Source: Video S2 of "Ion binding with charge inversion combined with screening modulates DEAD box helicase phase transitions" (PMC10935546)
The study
The authors ask how different salt ions affect condensates (liquid-like protein droplets) formed by disordered regions of the Ddx4 and Ddx3 proteins, in the test tube and in cells.

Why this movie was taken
It follows condensates live while the solution is changed. There are no cells. Purified Ddx4N1 (human Ddx4 residues 1-236) phase separates in 20 mM Tris, 150 mM NaCl, 5 mM TCEP, pH 8, on a siliconized glass coverslip under mineral oil. Free Alexa 488 dye (0.6 µM, net charge -3) is in the solution; brightness on the right reports where the dye is. Left: DIC; right: Alexa 488 fluorescence. Lower panels: single xy slice; upper panels: single xz slice (side view). Small horizontal ticks at the left edges mark where each slice lies in the other view. Border colour gives the treatment: white, before addition; blue, CaCl2 added (10 mM); magenta, EDTA, which chelates calcium, then added (20 mM). Confocal stacks (36 µm deep, 1 µm steps) every 15 s. Scale bar 5 µm.

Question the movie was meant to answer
Do the shape of the condensates on the glass and the distribution of the dye depend on calcium, and if so, how?

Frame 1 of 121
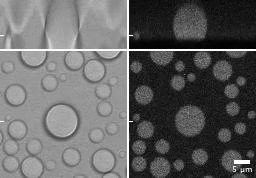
Before any calcium is added, Ddx4N1 has separated into a protein-rich phase that sits as rounded droplets on the siliconized glass, surrounded by a protein-poor solution. Other work shows that this disordered chain carries alternating blocks of positive and negative charge along with arginines and aromatic residues. Many weak, short-lived contacts among these hold the molecules together while leaving the phase liquid.

Surface tension explains the smooth circular outlines, from under 3 to nearly 10 µm across. In side view the largest droplet is a tall dome on a flat base narrower than its widest point, so the protein wets this glass poorly and favours contact with itself. Its apparent height may be exaggerated by axial blurring.

The trianionic Alexa 488 dye is enriched in every droplet and scarce outside. It fills the interiors fairly evenly, with no obvious bright rim, so it has partitioned into the protein phase rather than only coating its surface. Arginine-rich stretches probably help hold it there.

The experiment now asks whether Ca²⁺, possibly by binding acidic residues, changes the balance between protein-protein, protein-glass and protein-dye interactions. Droplet shape will report wetting and dye brightness will report partitioning; EDTA will test whether any response needs free calcium and can be reversed.

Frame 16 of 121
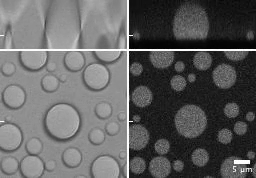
The Ddx4N1 phase is coarsening as a liquid, still without added calcium. Over nearly four minutes, neighbouring droplets touch and coalesce: at the upper right a small droplet first joins its neighbour, and about a minute later that product merges into the larger droplet beside it. Later, two droplets at the left edge combine as well. Each pair is still separate in one view and a single round droplet in the next, so neck growth and rounding take less than about 15 s: the protein contacts rearrange fast enough for surface tension to erase the joined shape. The upper-right pair lay almost in contact for about 45 s before fusing, which suggests that draining the thin solution film between them, not the flow of the protein, sets the wait. Fusion lowers the total interfacial area.

The central droplet widens from 9.4 to about 10.3 µm without a visible merger, and even the smallest droplets grow slightly. Small droplets settling from above or continued condensation could supply them; ripening, which would shrink the small ones, is unlikely to dominate.

The central droplet keeps its tall dome shape and restricted base, and dye enrichment stays similar. Coarsening alone therefore changes neither wetting nor partitioning appreciably, a useful baseline for calcium.

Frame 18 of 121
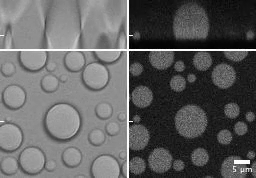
Still without calcium, the Ddx4N1 phase keeps coarsening by coalescence. At the lower left, a droplet about 5 µm wide and the roughly 7 µm neighbour it was almost touching become one droplet of about 7.6 µm. They are still separate one frame before, so contact, neck growth and rounding were again all completed in about 15 s. The capillary pull at the neck meets little viscous resistance, because the contacts between chains break and re-form quickly.

The product's width is what the combined volumes predict, so fusion explains its size without uptake of new protein. It settles between the two parents, nearer the larger, suggesting that the droplet bases slide over the siliconized glass rather than being strongly pinned.

The fused droplet holds dye as evenly and brightly as its neighbours, and the central dome keeps its shape, so the pre-calcium baseline stands.

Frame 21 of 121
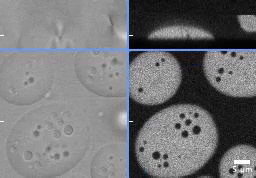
Calcium has changed how Ddx4N1 interacts with the glass and with the dye. The tall domes have given way to low, wide lenses, the largest about 25 µm across, with sharp, shallow edges, so the protein phase now wets the surface far better. Fusion must add to the width; the addition itself wasn't imaged, and droplets can't be matched one to one across it.

The phase stays liquid: an elongated, probably just-fused lens over 30 µm long becomes nearly round within one 15 s step. Alexa 488 inside stands about 1.8 times as far above the solution as before, with the solution still dark, so partitioning has increased. Ca²⁺ probably binds acidic residues, making the phase more favourable to the trianionic dye. It may bridge protein to the glass, or make the phase denser and less watery: among Ddx4N variants, stronger phase separation goes with better wetting of siliconized glass (PMC11919390).

The first lenses are riddled with dye-poor, round vacuoles, some notching the lens base in side view, so these probably sit on the glass. Within 15 s most of the small ones fade, and one close pair of about 2 µm merges into a vacuole of about 2.7 µm. They may be protein-poor liquid expelled as the phase equilibrium shifts, or solution trapped by fusion. Mixing could contribute to these changes, which EDTA will help test.

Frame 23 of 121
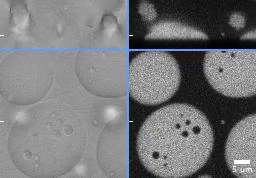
Under calcium, the Ddx4N1 phase keeps gathering protein on the glass and clearing its vacuoles. The vacuoles now shrink in place rather than meeting: small ones fade first, the upper-left lens loses all of its visible ones within 30 s, and the biggest in the central lens narrows only from about 2.8 to 2.5 µm. Merging, seen in one pair in the step before, has thus given way to dissolution: trapped solution dissolves into the protein phase and leaves by diffusion, fastest from small vacuoles because curvature raises their pressure. Their fixed positions fit attachment to the glass.

Droplets in suspension, about 5 µm across, remain nearly spherical, so calcium has not abolished surface tension; lenses form where protein meets glass. A suspended droplet at the right disappears as the lens there expands and then rounds, probably by settling and fusing. The central lens also rounds over 30 s, and its newly lopsided dome may record a recent arrival. Dye enrichment stays high and even, suggesting partitioning is near a plateau.

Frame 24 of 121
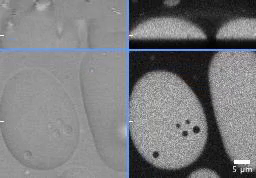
Calcium-treated Ddx4N1 lenses are now coalescing with each other on the glass. Within one 15 s step the upper-left and central lenses become a single egg-shaped lens, and the two on the right probably join into a long one. These products are still elongated, whereas micrometre-scale droplets rounded within a step before calcium. Larger size, more contact with the glass and perhaps higher viscosity could all slow relaxation.

In side view the central dome becomes taller and more symmetrical, as expected when merged volume is pulled inward. The lower edge of the old central lens retreats, so the protein's contact line still slides over the glass despite better wetting.

The surviving vacuoles keep their exact positions while the surrounding liquid rearranges, which strengthens the case that they are attached to the glass. The smallest vanish, some middle-sized ones shrink and the largest persists, still fitting dissolution. Dye enrichment is unchanged by fusion, so partitioning reflects the phase's chemistry rather than lens size.

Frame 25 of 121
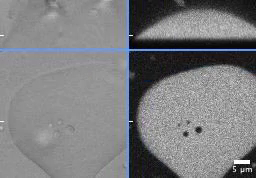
The Ddx4N1 lenses have coalesced again under calcium: the egg-shaped lens and its long right-hand neighbour become one body within 15 s, erasing a solution gap a few micrometres wide. The body tapers toward the bottom edge, where a smaller lens lay, so that lens has probably joined too, perhaps with protein beyond the field. The side view shows one smooth dome, roughly 9 µm tall instead of 7, as capillary pressure draws the merged volume together.

The lower-left contact line recedes by about 4 µm, yet the central vacuoles barely shift (the largest by under 1 µm). This further supports their attachment to the glass, though the largest may slip slightly. The two smallest nearly vanish while the largest hardly changes, again fitting dissolution. The isolated lower-left vacuole was large but is gone; the receding edge now runs past its site, so it probably opened into the solution.

Dye enrichment remains similar, consistent with partitioning set by phase chemistry.

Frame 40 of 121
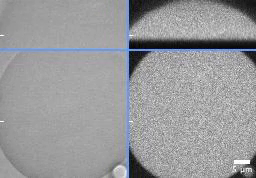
Under calcium, the Ddx4N1 lenses finish gathering into one large, vacuole-free cap by coalescing and then rounding. The tapered body becomes circular within 30 s. Further fusions leave an edge bulge and later a shallow notch, both smoothed away as the cap grows from about 37 to 47 µm wide and from about 9 to at least 12 µm tall, where its top reaches the limit of the side view. Rounding this quickly at such a size weakens my suggestion that higher viscosity slowed relaxation: calcium has not visibly gelled the protein.

Height and width grow together, so the edge angle stays roughly the same, near 55°. Balanced interfacial tensions would do this, with added volume simply enlarging the cap.

The last vacuoles vanish in size order almost without moving. The largest leaves only a faint remnant after 75 s, then nothing, well inside the contact line. Since it was first seen whole, its cross-section has fallen at a fairly steady rate, as expected when diffusion through the surrounding protein carries the solution away. This supports dissolution over escape at the edge. Similar, even dye enrichment suggests stable partitioning. Small suspended droplets remain round.

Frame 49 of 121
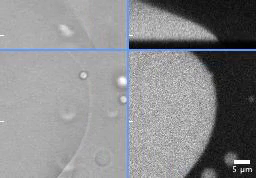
The Ddx4N1 cap has probably fused with a larger protein body beyond the left of the field, and capillary flow is drawing its liquid that way. The cap stays nearly circular for 45 s, then shifts without obvious shape change, which could be another unseen fusion or stage drift. Drift cannot explain what follows. Within one 15 s step the lower edge straightens into what looks like a bridge toward the left, and the side profile becomes a long ramp rising in that direction. Over the next 30 s the right contact line retreats about 12 µm, while the ramp climbs out of view.

The vacated glass is dark, with no detectable dye-bright film, so calcium improves wetting without pinning the protein or making it coat the surface completely. The advancing solution still meets a shallow edge. The straight flank suggests relaxation is unfinished. Dye enrichment is unchanged, and suspended droplets near the cap remain round.

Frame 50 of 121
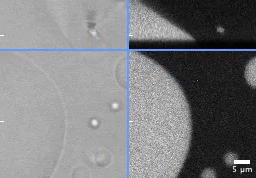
The Ddx4N1 body is still being drawn away, and its contact line slides another 8 µm or so back over the glass in 15 s. Two droplets near its lower edge stay almost exactly in place, which argues against stage drift and for real flow of the protein liquid.

The retreat is uneven: the upper flank recedes about 16 µm while the lower one moves only about 2 µm. The pull is therefore probably toward the lower left, fitting relaxation of a larger merged body outside the field. In side view the flank becomes straighter and steeper overall, as expected if a bigger, taller liquid body is gathering there, although its apex can't be seen.

The vacated glass again shows no dye-bright film. A rounded, dye-rich droplet also appears at the right border; solution moving into the vacated space may have carried it in, but its path isn't resolved. Dye enrichment in the main body stays similar.

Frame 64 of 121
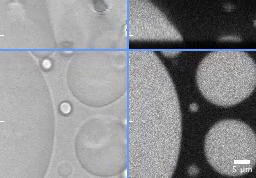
With free calcium still present, the large Ddx4N1 body finishes relaxing while new lenses grow on the glass it vacated. Its contact line recedes about another 4 µm, almost all in the first 15 s, then settles, and the ramp in side view becomes a convex dome edge of roughly 50°. The shallow ramp was thus a transient of flow. A bulge on its lower flank and then a corner on its upper flank each smooth away within about 15 s, probably after fusions; a small droplet had just touched the upper flank.

The lower lens appears in a single step: a large droplet, out of focus above the glass, hangs over a cluster of small ones, and 15 s later a round lens about 12 µm wide occupies the site and most of the cluster is gone. Settling and coalescence together therefore build lenses here. The droplet that appeared at the right border grows nearly in place into the upper lens. Both reach about 18 µm; the lower one turns teardrop-shaped and the upper one elongated, each round again within 30–45 s, as further droplets join.

Dye enrichment in the new lenses matches the main body's, supporting partitioning set by phase chemistry. The small dome in side view is only a cut through a lens margin, so its height is misleading.

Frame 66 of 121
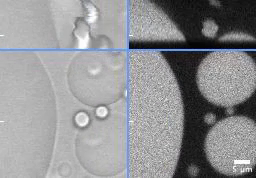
With calcium present, the Ddx4N1 on the glass keeps growing by collecting smaller condensates. In the first 15 s, the dye-rich patch between the large body and the upper lens disappears while the body's neighbouring flank moves outward, so they probably fused. The body's edge then advances about 1 µm elsewhere; a droplet beside it also goes out of sight, but whether it was absorbed isn't resolved. The lower lens expands about 1 µm toward the upper one, whose left edge stays put, arguing against stage drift.

The side view strengthens the settling explanation: a nearly spherical droplet, about 5 µm wide, now hangs just above the glass beside the lower lens. If it is the one seen higher 15 s earlier, it fell roughly 5–6 µm. Another droplet lies between the lenses without clear fusion. Such small droplets look dim because the slice catches their margins. Dye in the lenses and body stays similar, so growth again leaves partitioning unchanged.

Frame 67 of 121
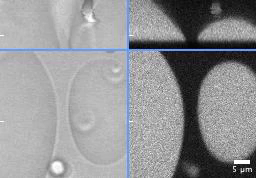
The two Ddx4N1 lenses on the cleared glass have coalesced under calcium. Within 15 s their gap of about 3 µm closes, leaving one convex oval, about 33 µm long, with no neck. The small droplet lying between them is gone and may have bridged the gap. The nearly spherical droplet beside them is also missing, its site now covered by protein, so both were probably absorbed.

Capillary flow fills the waist while both outer ends retreat: the lower edge by about 4 µm, the upper by at least as much. The large body's edge stays put across a gap of roughly 5 µm, ruling out drift. The oval is still relaxing, but its smooth outline again shows fluid protein and a mobile contact line.

The side view now cuts well inside the merged lens, so its roughly 7 µm dome isn't all new height. Above it, another droplet hangs about 2 µm lower than before, probably settling. Dye enrichment is unchanged by fusion.

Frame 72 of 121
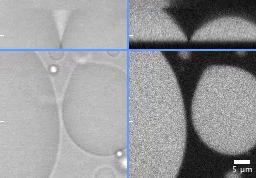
The merged Ddx4N1 lens rounds within one 15 s step under calcium. Its long axis shortens from about 33 to 28 µm while its waist bulges toward the large body, then it holds that shape for about 45 s. This confirms the oval was a transient of fusion and that the protein remains fluid.

In the same step the droplet at the body's lower flank disappears and that flank moves out by 1–1.5 µm, so the body has probably absorbed it. Advance of the body and rounding of the lens together narrow the gap between them from more than 4 to under 3 µm, and slow spreading or added protein takes it to about 2 µm; nearer the glass, the edges almost touch. A small dye-bearing droplet briefly sits in this wedge, then disappears without joining the two bodies. One body probably absorbed it, leaving a thin barrier of solution between them.

In the last step, the lens's upper flank straightens and gains a corner, probably from fresh fusion with a droplet at its margin. The body's side profile also gains an overhang, perhaps a settling droplet merging with its flank, although motion during the stack could distort it. Dye enrichment remains similar.

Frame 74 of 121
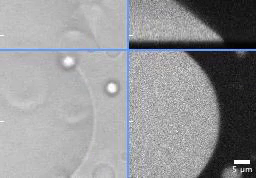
The Ddx4N1 lens and the large body have now coalesced under calcium, ending the standoff across their thin solution barrier. Within 15 s the gap fills and the lens becomes a broad nose on the body, with concave flanks marking the former neck. Its outer edge, previously beyond the field, is already retreating. In the next 15 s this edge slides back about another 9–10 µm while the waist fills, leaving one convex outline. Capillary pressure differences probably drive both movements, pulling protein from the strongly curved tip toward the larger body.

In side view, the long, shallow ramp steepens to roughly 40°, a transient like the one after the earlier large fusion. A small droplet beside the upper flank is overrun, probably absorbed, whereas the one near the lower flank stays put, ruling out drift.

The vacated glass again shows no dye-bright film, so wetting remains partial and the contact line mobile. No seam in dye brightness marks the former boundary, consistent with the two bodies being the same phase with equal partitioning.

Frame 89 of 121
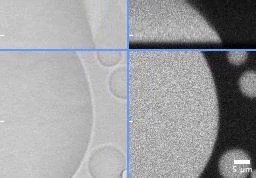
With calcium still present, the large Ddx4N1 body takes up more protein, relaxes, then holds its shape. Within the first 15 s a lobe swells its upper flank by nearly 5 µm, with a concave waist between the lobe and the old tip, while the tip draws back about 2 µm. Another body has therefore probably fused with it just outside the field. The waist fills in the next 15 s and the tip recovers within another 15, leaving a gently curved edge. In side view, the straight ramp becomes a convex dome edge of roughly 50–60°, as after the previous large fusion. For the next three minutes this edge moves out by less than 1 µm, partly when a droplet about 3 µm wide beside it is absorbed, suggesting that capillary pressures have nearly evened out and wetting is steady.

Settling also has clearer support: a droplet seen out of focus by DIC above the cleared glass is replaced within 15 s by a dye-rich droplet at almost the same place. It later becomes about 9 µm wide as it shifts toward a neighbour at the right border, so the two probably coalesced. The lower droplet reaches about 11 µm without touching the body.

Dye enrichment in the body is unchanged. The small droplets probably look dimmer because blur mixes in dark solution, and they match the body better as they grow.

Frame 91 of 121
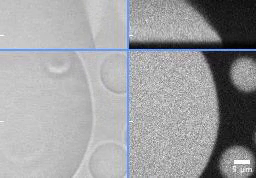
With calcium present, the two Ddx4N1 droplets near the upper flank of the large body coalesce, while the body itself stays at rest. One droplet was about 6-7 µm wide and the other about 9 µm. They are still separate after 15 s, but by 30 s one nearly round droplet of about 11 µm lies between their former positions. Its size is roughly what their combined volumes predict. Contact and rounding within one step show that the protein remains highly fluid long after calcium was added. The droplet near the lower flank also enlarges slightly as a small neighbour at its margin disappears, probably absorbed.

The large body's contact line and side profile hold, so wetting stays steady. DIC shows a blurred arc over the body sharpening into a smaller crescent, with no matching dye contrast in this slice. It may be a droplet settling onto the dome, though a vacuole higher in the body is possible. Dye enrichment is unchanged.

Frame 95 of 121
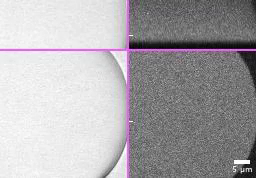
Chelating calcium with EDTA is reversing both of its effects on Ddx4N1. At the first view after the addition, the large body's edge angle, roughly 50° under calcium, is about 100°, so its wall leans outward above its base. Its contact line has pulled back 3–5 µm while a neighbouring droplet keeps its place. In other work without added calcium, Ddx4 1–236 also stands above 90° on siliconized glass (PMC11919390). Loss of Ca²⁺ from acidic residues or protein-glass bridges would explain this.

Alexa 488 becomes less enriched from the outside in. At first view the body's outer few micrometres and upper part are already dim, while the deep interior near the glass is almost as bright as before. Over the next 30 s the gradient nearly vanishes as the whole body dims. Exchange of EDTA, calcium or dye through this large body is therefore limited by diffusion, perhaps helped by flow. Chains in Ddx4N1 droplets diffuse at only about 0.4 µm² per second (PMC4352761), so the faster levelling fits small solutes. Bleaching wouldn't dim the rim first; dilution, added salt or a pH shift could contribute.

The protein still flows. The body advances about 6 µm while its neighbours stay put, then sweeps over their sites, probably absorbing them. An unseen fusion probably drives this, and the stepped side profile is likely motion during the stack.

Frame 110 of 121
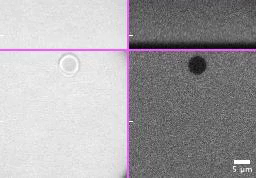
With calcium chelated, the Ddx4N1 body comes to rest and protein-poor liquid separates inside it. The body's edge spreads almost out of the field within about 75 s, then barely moves, so the fusion-driven flow has probably finished.

A tiny spot first appears in DIC and grows in nearly the same place as a round, nearly dark vacuole, from about 2 to 5.7 µm wide over two minutes. No merging vacuoles are seen, so it probably nucleated and grew by diffusion; dilute voids are known to nucleate inside protein condensates (PMC13159163). Its cross-section enlarges fairly steadily for over a minute, as diffusion-fed growth would, then levels off, fitting a dwindling excess of solution. EDTA may have shifted the equilibrium composition faster than solvent could leave through such a large body. This reverses the shrinkage seen under calcium. The side view misses the vacuole, so a rising vacuole or one trapped by fusion remains possible.

Alexa 488 keeps dimming for about 90 s, evenly across the body, then stays roughly level. Its brightness above the solution is now close to that of the droplets before calcium, about half the calcium value, so the dye effect has largely reversed. The protein phase still concentrates dye moderately, as it did at the start.

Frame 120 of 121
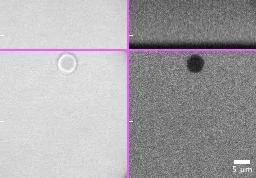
With calcium chelated, the Ddx4N1 body stays at rest, while the protein-poor vacuole inside it stops growing and begins to shrink. It reaches about 6 µm within the first 45 s, holds for about 45 s, then falls to roughly 5.4 µm. The excess liquid separated after EDTA may now be dissolving back into the protein phase and leaving by diffusion. Because the slice crosses it at one height, a rising vacuole would also look narrower.

Alexa 488 inside the body brightens again, so my earlier levelling-off was only a minimum. The rise begins about when the vacuole stops growing, and its brightness above the solution gains about a quarter in under two minutes, without returning to the calcium level. It is almost the same across the body and at all heights shown, unlike the dimming from the outside in after EDTA. Slow inward diffusion of dye is therefore less likely to explain it alone. The protein may be growing denser as solvent leaves, which would fit the vacuole; slow mixing of the surrounding solution or a change in detection can't be excluded. The later dye level therefore can't be read as a pure calcium effect. The body's edge lies outside the view, so its final wetting can't be judged.

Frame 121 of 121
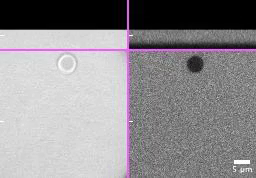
With calcium chelated, the Ddx4N1 body remains at rest in this last 15 s. The vacuole stays round in nearly the same place. Its dye-poor core may narrow slightly, from about 5.4 to 5.1 µm, but its DIC rim hardly changes, so this step alone adds little support for dissolution. Dye in the body is about as bright as before. The body hasn't flattened: the last stack ends early, so the upper slices are missing.

Over the whole movie, Ca²⁺ made the protein wet the glass better and about doubled the take-up of the trianionic dye while it stayed liquid. EDTA turned the edges from about 50° to about 100° and brought dye brightness down, from the outside in, to near its starting value, so both effects depend largely on free calcium, probably through acidic residues. The dye later regained part of what it had lost, the body's edge left the view, and coalescence kept changing its size, so the final state isn't a clean return to the start. The vacuole suggests the interior hasn't fully equilibrated.

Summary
Ddx4N1 forms a liquid, protein-rich phase, probably held together by many brief contacts between its disordered chains. Before calcium (0 to about 4.5 min), it forms tall droplets moderately enriched in Alexa 488. Touching droplets fuse and round within about 15 s.

By 5 min, after CaCl2, the protein sits on the glass as low, wide lenses with dye about twice as enriched. Trapped vacuoles shrink away by about 7.5 min. Settling and coalescence gather the lenses into ever larger bodies. Fusions around 12 and 18 min pull contact lines many micrometres across the glass, leaving no detectable film. Between fusions, the edge settles near 50–60° and dye enrichment stays nearly steady.

At about 23 min, after EDTA, the body's wall leans outward at about 100°. The dye dims from the outside in, evens out within 45 s, and reaches a minimum near its pre-calcium level at about 25 min. The body soon fills the view. A vacuole grows inside it until about 28 min, then shrinks slightly, while the dye partly recovers by 30 min. Times are nominal, because neither addition was imaged.

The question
Largely answered. Calcium made the condensates wet the glass better and concentrate more trianionic dye: compare the tall, dimmer droplets of frame 1 with the low, brighter lenses of frames 21–24. Frames 64 and 89 show that both effects persist. EDTA brought the edge back above 90°, as in frame 1, at first view (frame 93) and took the dye close to its starting brightness (frames 95–110), so both effects depend largely on free calcium. Calcium binding to acidic residues is a plausible cause that the movie doesn't test.

A clean return to the start isn't shown. Dye rises again by frame 120, and the edge is out of view in frame 121. Coalescence also changes body size, and no control for mixing, added chloride or dilution is shown.

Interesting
1. Vacuoles shrink under calcium, smallest first and with little merging, but one grows and then shrinks after EDTA. Cross-sections change at fairly steady rates, as diffusion would give. Solvent may enter or leave the protein phase as its equilibrium composition shifts. Dissolution under calcium is fairly well supported; nucleation after EDTA is tentative. Test: image whole vacuoles in 3D and measure protein concentration in both phases during controlled calcium exchange.

2. After EDTA, the edge is already steep at first view, while dye fades from the rim and top inward. Exchange through the body is probably diffusion-limited, so contacts at the surface respond before the bulk. The later recovery is nearly uniform, so it probably has another cause. I'm confident of the inward dimming, unsure what limits it: EDTA or calcium moving in or out, or the dye itself. Test: vary body size in a flow cell, with labelled protein, a calcium indicator and a detector reference.

3. Calcium-treated protein still flows, and its contact line slides without leaving a visible film. Calcium may retune interfaces without gelling the phase; making the phase denser could do this as well as bridging to the glass. I'm confident of the fluidity, but viscosity wasn't measured. Test: FRAP or bead microrheology, protein concentration inside, and contact angles on glass of different surface charge and hydrophobicity.

